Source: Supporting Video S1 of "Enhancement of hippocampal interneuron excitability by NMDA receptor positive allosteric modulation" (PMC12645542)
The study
The authors test what EU1622-240, an allosteric modulator of NMDA receptors (glutamate-gated, calcium-permeable channels), does to hippocampal neurons, using electrical recordings in mouse brain slices and calcium imaging in cultured rat neurons.

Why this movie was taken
It belongs to the calcium imaging. Dissociated hippocampal neurons from newborn rats were transfected with the calcium sensor GCaMP6s (grey, brighter when calcium rises). They were imaged at 32°C in magnesium-free solution with TTX, which blocks evoked transmitter release, leaving spontaneous vesicle release. Each image is a single spinning-disc confocal plane of the dendritic arbor, 60x objective. Two panels show the same neuron: left, before the drug (clock from -300 to -237 s); right, after 3 µM EU1622-240 (clock from 480 to 542 s). The panels play side by side but were recorded at different times. No scale bar is visible.

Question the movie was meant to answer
How do calcium signals in the same neuron compare before and after the drug, in place, brightness, duration and number?

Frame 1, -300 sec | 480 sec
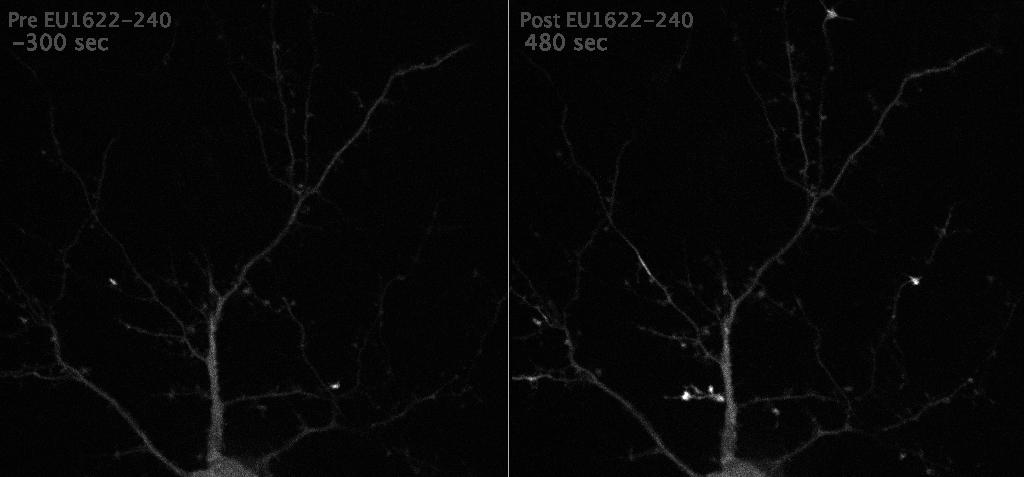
This neuron is sitting without action potentials, receiving single packets of glutamate at scattered synapses along its dendrites. The soma lies at the bottom edge, and a thick primary dendrite divides into thinner branches studded with spines, the small protrusions that carry most excitatory synapses. TTX blocks sodium-channel spikes, but vesicles still fuse occasionally at random. Without magnesium to plug the pore, NMDA receptors can open at resting potential when glutamate and co-agonist bind, letting calcium enter. The narrow spine neck usually slows its escape into the shaft. GCaMP6s reports this calcium, with a decay slow enough to outlast the channel openings; its dim resting fluorescence outlines the cell.

Before the drug, the dendrites are near rest, with two compact bright spots of spine size, probably separate synaptic events. After EU1622-240, several sites are active at once: a short side branch beside the primary dendrite has bright spine-like heads and some signal in its shaft, a stretch of thin dendrite glows without an obvious spine, and other spots lie on distant branches. The primary dendrite looks similar in both panels, arguing against a cell-wide calcium rise. Stronger receptor currents could explain this, as could chance timing or calcium from other channels or stores; one frame cannot give duration or frequency.

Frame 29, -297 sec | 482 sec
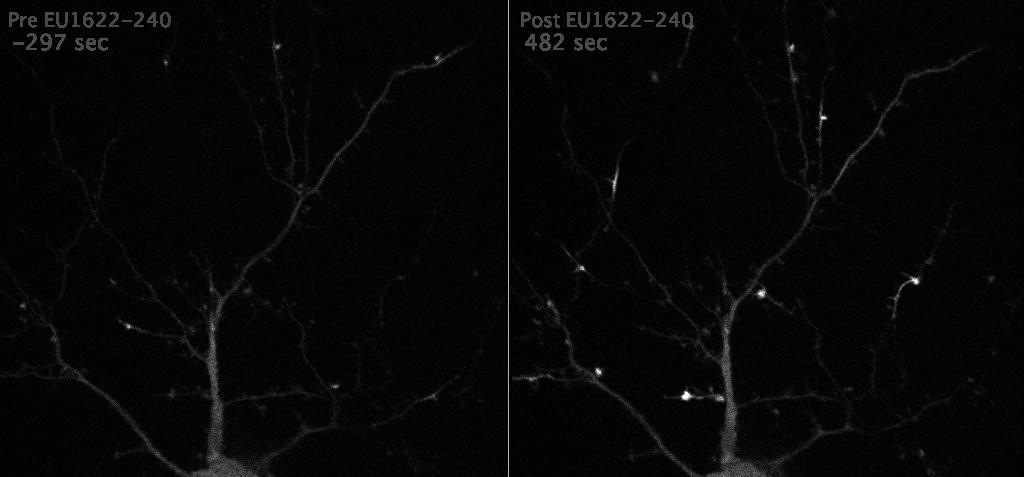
Individual synapses are switching on independently, and after EU1622-240 more of them overlap and some spill calcium into the dendrite. Before the drug, the two early spots fade over about two seconds as calcium is pumped out and GCaMP6s releases it. Small, dim signals then arise on separate branches, as expected from random vesicle fusion.

After the drug, new spines light up one after another, including one beside the bend of the primary dendrite that brightens in under half a second, stays near its peak for just over a second and has begun to dim by the end. On a distant branch, a spine-sized signal is followed by brightening along the adjoining shaft, probably by diffusion, perhaps helped by other channels or stores. The glowing shaft stretch fades while another appears elsewhere, so these are local transients. The largest head on the short side branch remains bright throughout, consistent with prolonged entry, though repeated release or sensor saturation could also explain it.

A distal spine near the top of a thin branch fires in both panels. The untreated signal is close to its peak while the treated one has only begun to rise, so their strengths cannot yet be compared.

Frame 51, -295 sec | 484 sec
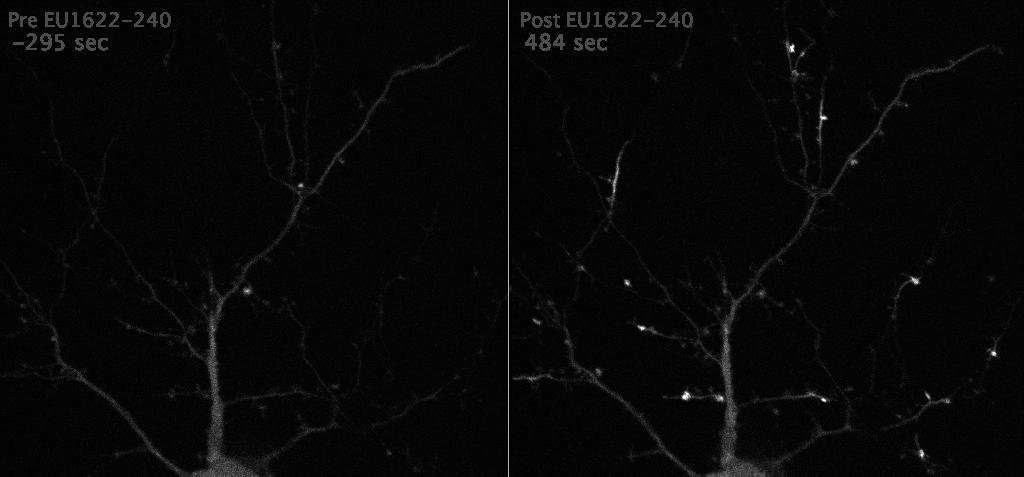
After EU1622-240, the neuron recruits new synapses faster than old signals clear, so calcium transients accumulate across the arbor. New spine-sized signals appear in succession on several branches while earlier ones persist. Before the drug, the dim distal signals decay and only two new sites are obvious: a spine at the upper branch point and, at the end, one beside the primary dendrite's bend.

That bend spine fades in the drug panel over about two seconds, while the largest side-branch head has now stayed bright for about four, so durations vary between synapses. The topmost spine of a thin branch, which also fired before the drug, climbs to a clearly brighter level after it.

Calcium also spreads beyond spines: one thin shaft glows farther toward its tip, then dims. On another branch the shaft fades while the spine head stays bright, probably because calcium there is diluted and extruded while entry continues in the head. A side-branch tip active in both panels looks brighter after the drug, consistent with potentiated NMDA receptors, though vesicle content and peak timing could differ.

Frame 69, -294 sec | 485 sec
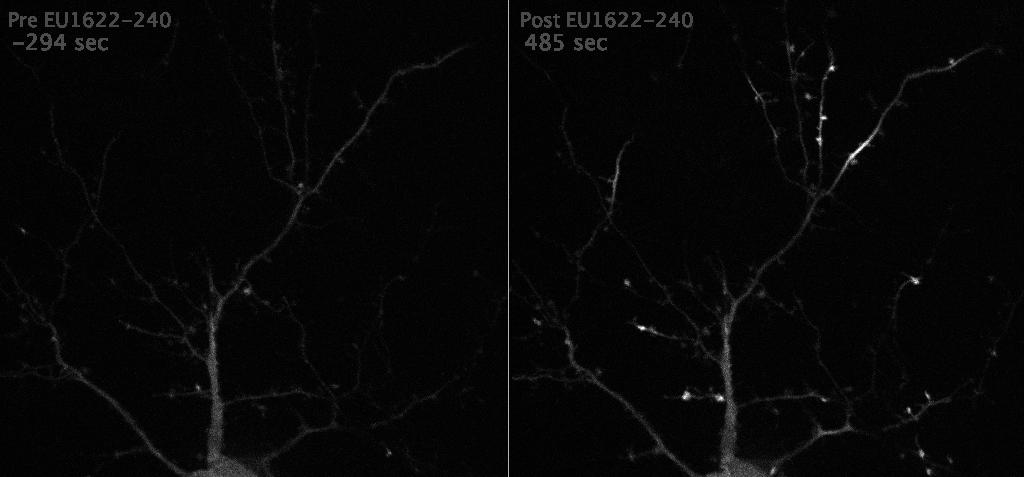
After EU1622-240, calcium signals now involve thick dendrites as well as spines and thin branches. Beyond the upper branch point, a shaft stretch brightens abruptly just past a spine that lit nearly a second earlier, and the glow then extends in both directions along the dendrite. The shaft outshines that spine, so leakage through its neck is an unlikely sole source; a shaft synapse, voltage-gated calcium channels or store release could contribute. The lower right dendrite, nearer the soma, also glows along a stretch beside its fork from about 485 s, without a bright spine in view. The primary dendrite stays near baseline, so these rises are still local.

A thin branch at the upper branch point shows a clearer sequence: a spine lights first, then the adjoining shaft, and the signal lengthens toward the branch point within about a second. On the next branch, two more spines join an active one, by chance or through local coupling. Meanwhile a distal spine and the topmost cluster fade, so clearance continues alongside recruitment.

Before the drug, the two recent spines dim and a few faint, compact signals arise without obvious shaft spread.

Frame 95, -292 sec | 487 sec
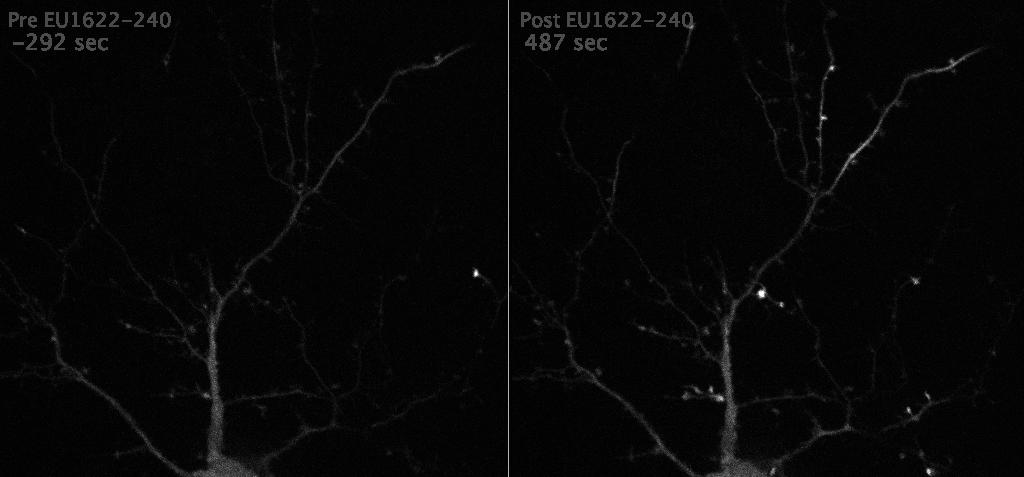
After EU1622-240, older transients are clearing while new synapses fire, and one spine shows that the same synapse can respond repeatedly. The spine beside the primary dendrite's bend, which lit near 481 s and faded, brightens again abruptly at the end of this interval, together with a small site on the adjoining thin branch. A second vesicle release is the likely cause; the neighbour could be coincidental or coupled. The primary dendrite beside them does not light up.

The bright thick-dendrite stretch holds for about two seconds and then begins to dim. Near the tip of the same dendrite a separate compact site lights abruptly near 486 s and its own shaft glows, with near-resting dendrite between the two, so a second, distal input explains that signal better than diffusion from the first. The largest side-branch head finally fades, about six seconds into the recording, while smaller neighbouring heads stay active.

Before the drug, a distal spine suddenly becomes very bright, with faint signal in the thin process beside it. Untreated synapses can therefore produce strong events; so far the clearer difference is how many sites overlap and how long some persist.

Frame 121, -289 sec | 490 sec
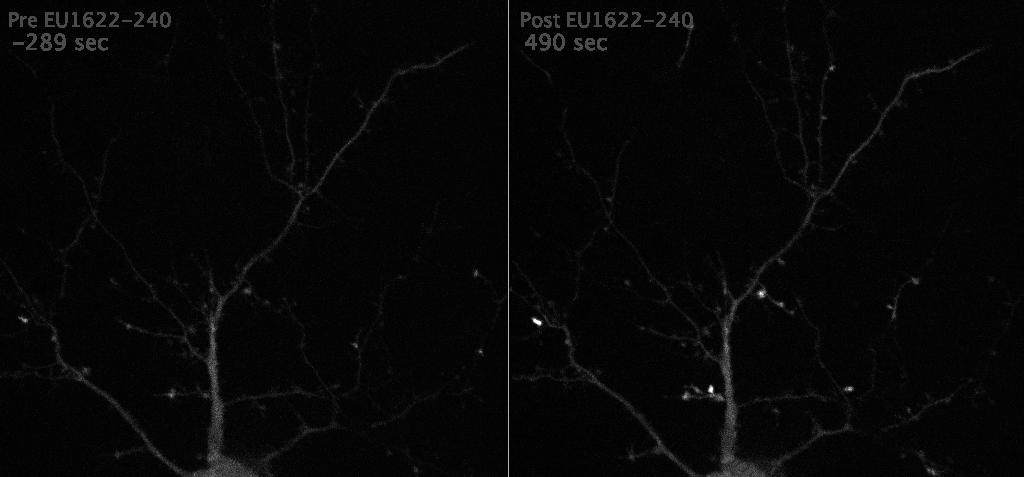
Calcium is being cleared from the dendrites while release shifts to other synapses, and one spine now gives a same-site comparison. On the outer left branch, a spine reaches only a moderate peak before the drug. After EU1622-240 the same spine jumps to a very bright level at about 488 s and is still bright nearly two seconds later. That fits larger, longer NMDA receptor entry, although vesicle content or repeated release could also differ.

In the drug panel, the thick-dendrite glow sinks to baseline over about two seconds without invading the primary dendrite, so this calcium was removed or diluted locally; the separate signal near that dendrite's tip fades as well. The bend spine stays bright for about two seconds and its neighbour for just over one, with the thin process between them glowing, which favours local spread along that branch; both then dim. A side-branch head reactivates, and new sites appear on two right-hand branches.

Before the drug, the very bright distal spine decays steadily to a faint level, and the few new signals stay compact.

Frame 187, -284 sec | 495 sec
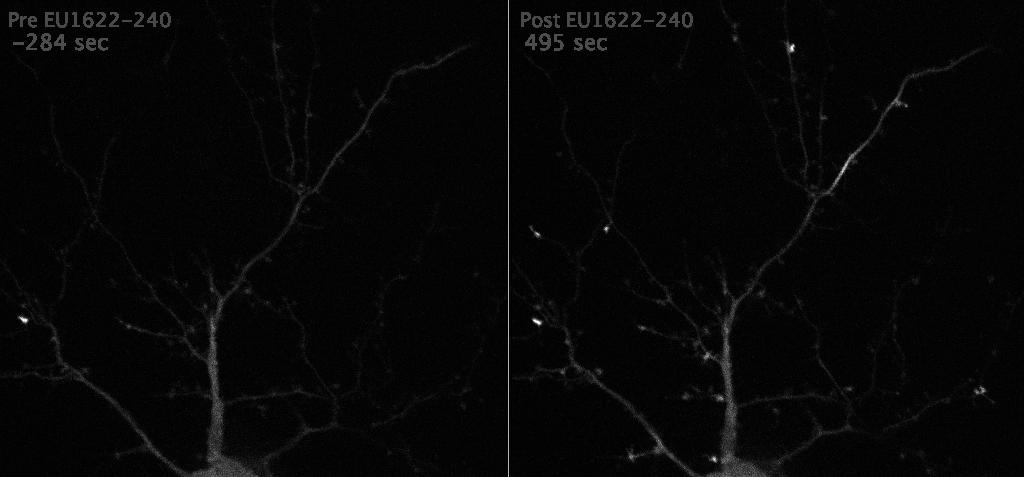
After EU1622-240, the thick dendrite beyond the upper branch point fires again, but at a neighbouring stretch: this signal starts on the branch-point side of the nearby spine, whereas the one near 485 s lay just past it. The dendrite therefore has at least two adjacent sites that can light its shaft. The shaft begins to rise near 491 s, peaks near 493 s, then dims slowly while the glow extends to both sides, and the primary dendrite below the branch point stays near rest. No comparably bright spine precedes the rise, which favours a shaft synapse, perhaps with store release or voltage-gated channels adding to it.

The outer-left spine now weakens its earlier use as a drug comparison. Before the drug it fades, then flares to a brightness like the treated peak; after the drug it also dims and reactivates. One synapse's events evidently vary widely, probably with vesicle content, and saturation could hide a difference at the top.

Elsewhere in the drug panel, a right-hand spine holds its signal for about three seconds before clearing, while a spine high on a thin branch stays bright from 493 s onward. Untreated signals remain few and compact.

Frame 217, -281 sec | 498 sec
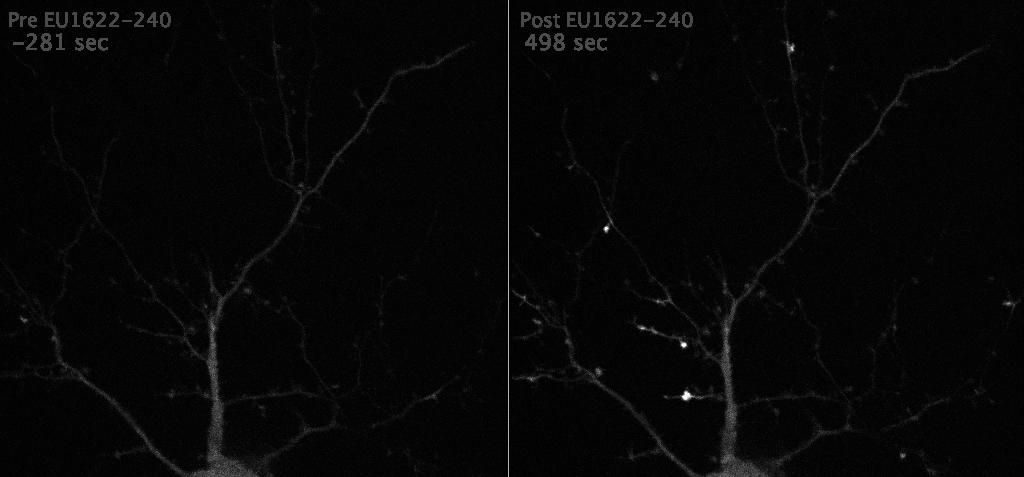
After EU1622-240, calcium keeps entering some synapses for seconds and spreads along their branches, while other sites clear. A head on the lowest short side branch goes from dim to very bright within about a second and holds near that level to the end, as its shaft glows on both sides. On the side branch above, the tip brightens first, the signal lengthens toward the primary dendrite, and a separate spine closer in fires abruptly at the end. The primary dendrite stays near rest, probably because its larger volume dilutes what arrives.

The thick-dendrite hot spot returns to near baseline over about two seconds. The outer-left spine loses half its signal in a little over a second in both panels, no slower with the drug, so clearance is not obviously impaired. Persistent signals elsewhere therefore more likely reflect prolonged or repeated entry, although saturation could flatten their peaks.

Before the drug, one new spine beside the thick dendrite brightens briefly, without shaft spread, and the arbor falls nearly quiet.

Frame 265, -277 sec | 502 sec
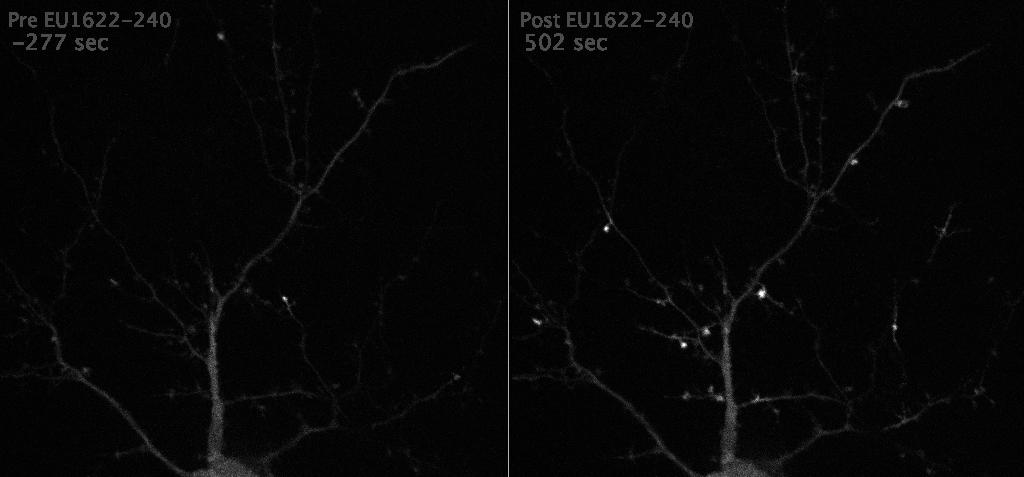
After EU1622-240, some synapses hold high calcium for seconds while neighbours clear, so signal length is set locally at each spine. A spine near the fork of the left thin branch stays almost equally bright for about four seconds, and so does the head on the middle side branch, even as the glow along that branch fades. The very bright head on the lowest branch instead holds its level only until about 499 s and then sinks to near its surroundings over two to three seconds. Clearance therefore works close by, and the plateaus probably reflect slow receptor closing, repeated release or a saturated sensor.

The bend spine fires for at least a third time, climbing over about two seconds and staying bright to the end, longer than before. Two spines on the thick dendrite light near 501 s without obvious shaft brightening, supporting a separate source for the earlier hot spot.

Before the drug, quiet gives way to scattered single-spine events, one of which, on the thick dendrite, fades within about a second. A stretch of the lower right dendrite also glows faintly for about two seconds near -281 s, so shaft signals can arise there without the drug.

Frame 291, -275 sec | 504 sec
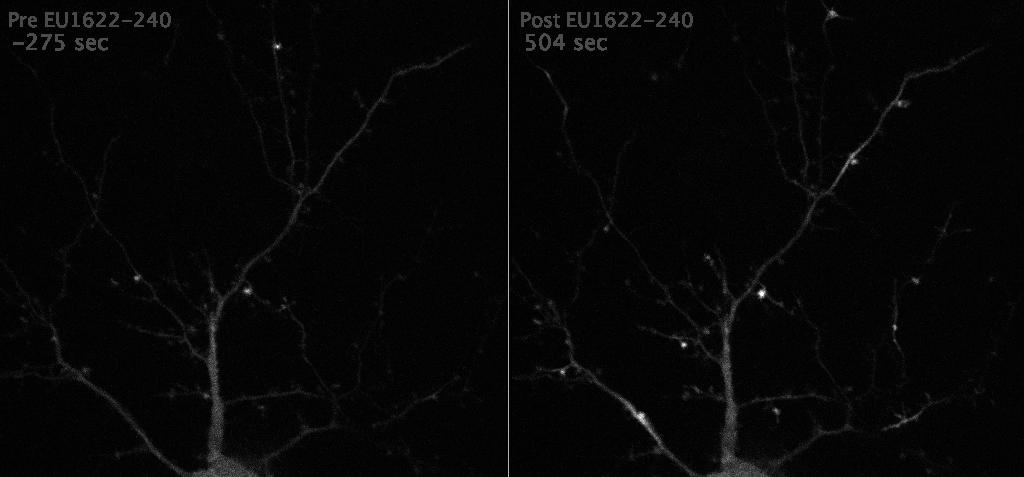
After EU1622-240, calcium entering at one site now invades a thick dendrite near the soma. On the lower left dendrite a compact spot lights just after 502 s and brightens within about half a second, then the shaft glows on both sides of it. This spot-first order suggests synaptic entry spreading by diffusion, perhaps helped by voltage-gated channels or store release. The soma shows no clear rise.

The shaft beyond the upper branch point glows weakly again near 504 s, as the fading spine beside it re-brightens. This weakens my earlier inference of a separate source: that spine may contribute to the shaft signal.

The left-fork spine finally dims over about two seconds, while the bend spine and middle side-branch head stay bright. Before the drug, the bend spine also fires and is still brightening at the end, so its strength cannot yet be compared with the long treated event. Two other untreated spines light, one brightly, without shaft spread.

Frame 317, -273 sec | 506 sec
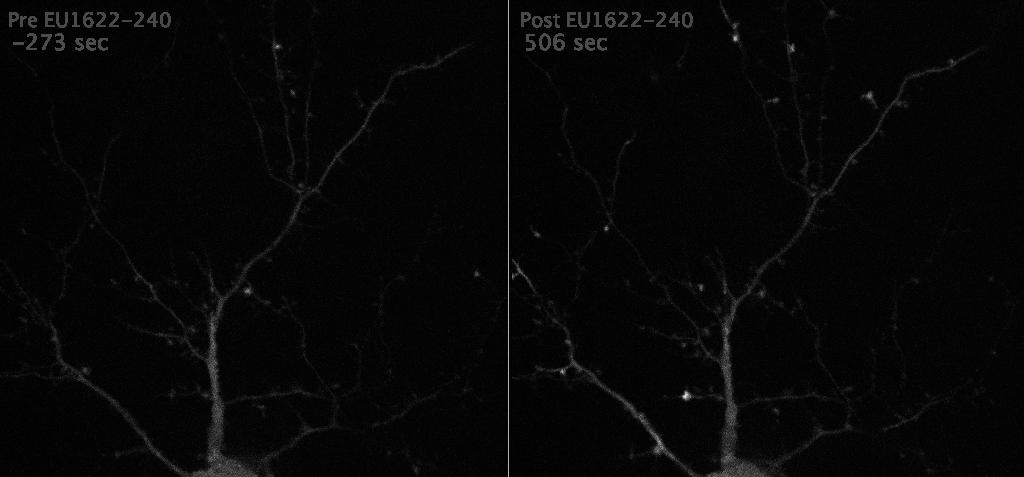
After EU1622-240, the invading calcium on the lower left dendrite spreads toward the soma and thins out: the compact entry spot fades over about two seconds while the shaft nearer the cell body keeps a moderate glow. The soma still shows no clear rise, so dilution and extrusion probably contain it. The upper hot spot, bend spine and middle side-branch head also dim, as release moves to spines on several upper branches. The lowest side-branch head fires again, climbing for more than a second, which suggests continued or repeated entry. At the far left, a spot lights first and its thin shaft then glows.

Before the drug, the bend spine keeps brightening to a level close to its treated signal, then fades within about two seconds. At half height this event lasts about 1.5 s, against more than five seconds for the treated one, so here duration separates the two conditions more than peak brightness, which saturation may hide. The untreated left-branch spine is also followed by a brief glow in the adjoining shaft, showing that spread can occur without the drug.

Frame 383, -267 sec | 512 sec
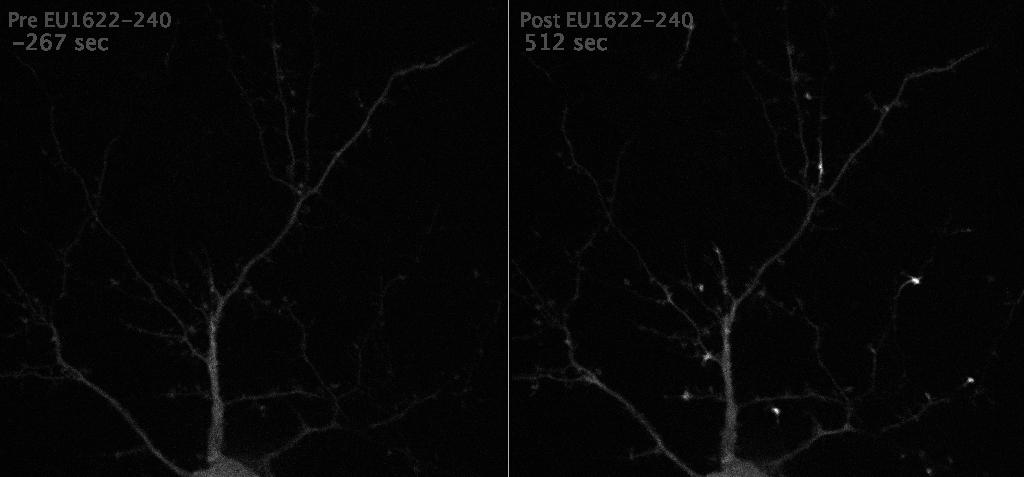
After EU1622-240, calcium rises again within the shaft of a second dendrite near the soma, the lower right one, which glowed less brightly near 485 s and, untreated, near -281 s. The stretch beside its fork brightens abruptly near 509 s with no comparably bright spine visible first, then the glow spreads to both sides and fades over about two seconds, while the soma stays near rest. As at the upper hot spot, a shaft synapse, channels or stores could supply it, or a spine outside this focal plane. Its recurrence in both conditions points to a fixed source at that place.

The lowest side-branch head holds a near-constant high level until about 510 s, then dims over two seconds, so clearance follows once entry stops. The lower left dendrite also returns toward rest. Around 512 s several separated spines and thin shafts light within a second, including a distal head whose adjoining process glows; without a visible wave linking them, coincident release is likely.

Before the drug, one thin-branch spine fires near -272 s, its shaft glows within a second, and both clear by about -269 s. Local spread therefore recurs without the drug, but briefly, and the arbor falls quiet.

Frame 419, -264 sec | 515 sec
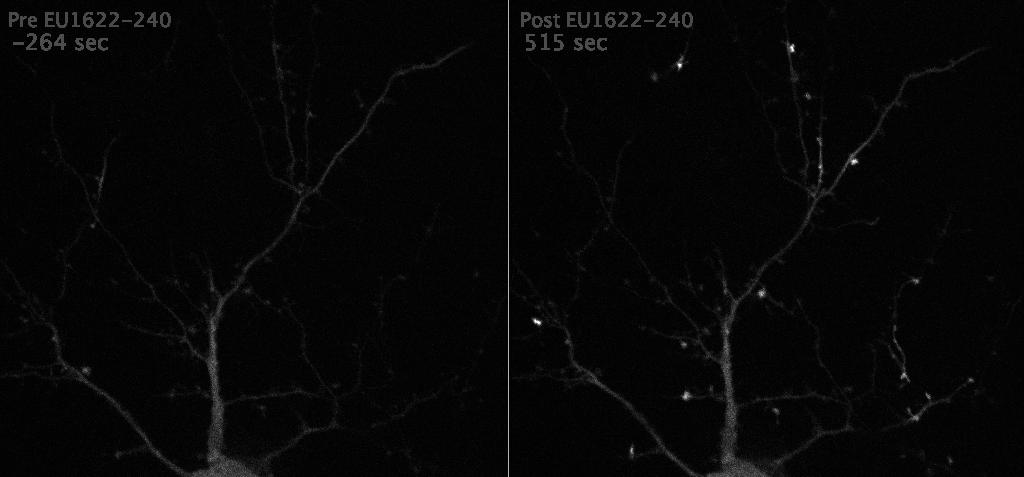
After EU1622-240, two inputs on one distal right-hand branch merge their calcium into a continuous shaft signal. The upper head is bright from 512 s and its process glows; near 513 s a forked site farther along fires, and within about a second the shaft between them fills in as the upper head dims. Calcium probably diffuses from both ends, and the thin shaft's small volume keeps it concentrated enough to see.

On a thin branch at the upper branch point, a spot lights first, its shaft glows within half a second, and a beaded remnant lasts to 515 s. The bend spine fires again near 514 s while the primary dendrite stays near rest. A spine beside the recurrent thick-dendrite hot spot brightens near 514 s, and the nearby shaft then glows weakly, consistent with spine input contributing there.

Before the drug, only a dim spine near the left fork, a short thin-shaft glow and one lower-left spine appear, so untreated synapses are still responding, but with little overlap.

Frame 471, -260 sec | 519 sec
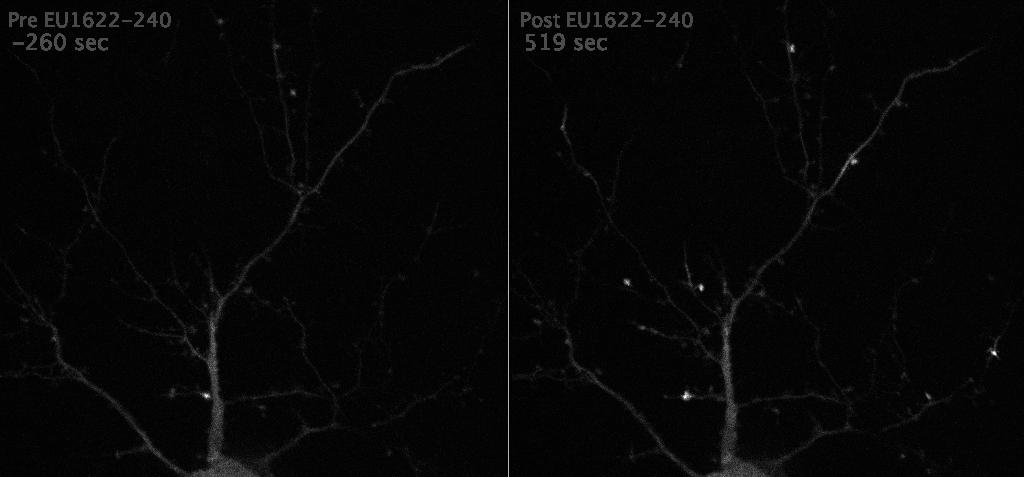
After EU1622-240, neighbouring synapses on the lowest side branch are active together, but their calcium clears at different rates. Just after 515 s, two sites near the branch base flare abruptly while the outer head is already bright; they fade over about two seconds, whereas the outer head stays bright to 519 s, suggesting longer or repeated entry there. Before the drug, a spot near the same base lights strongly but alone at the end.

The spine beside the recurrent thick-dendrite hot spot stays bright throughout, yet the dendrite next to it glows only weakly. Two brief, faint rises, near 517 and 519 s, appear in the shaft on the branch-point side of that spine. Several seconds of spine signal therefore do not reproduce the strong shaft events, so the spine alone is a poor explanation for them. The merged distal right-hand signal sinks to near rest over about three seconds, while a spine left of the bend lights near 516 s and stays bright.

Before the drug, a spot near the thick dendrite's far tip is accompanied by shaft glow around -263 s, mostly gone within two seconds. Thick-dendrite spread is therefore not unique to the drug.

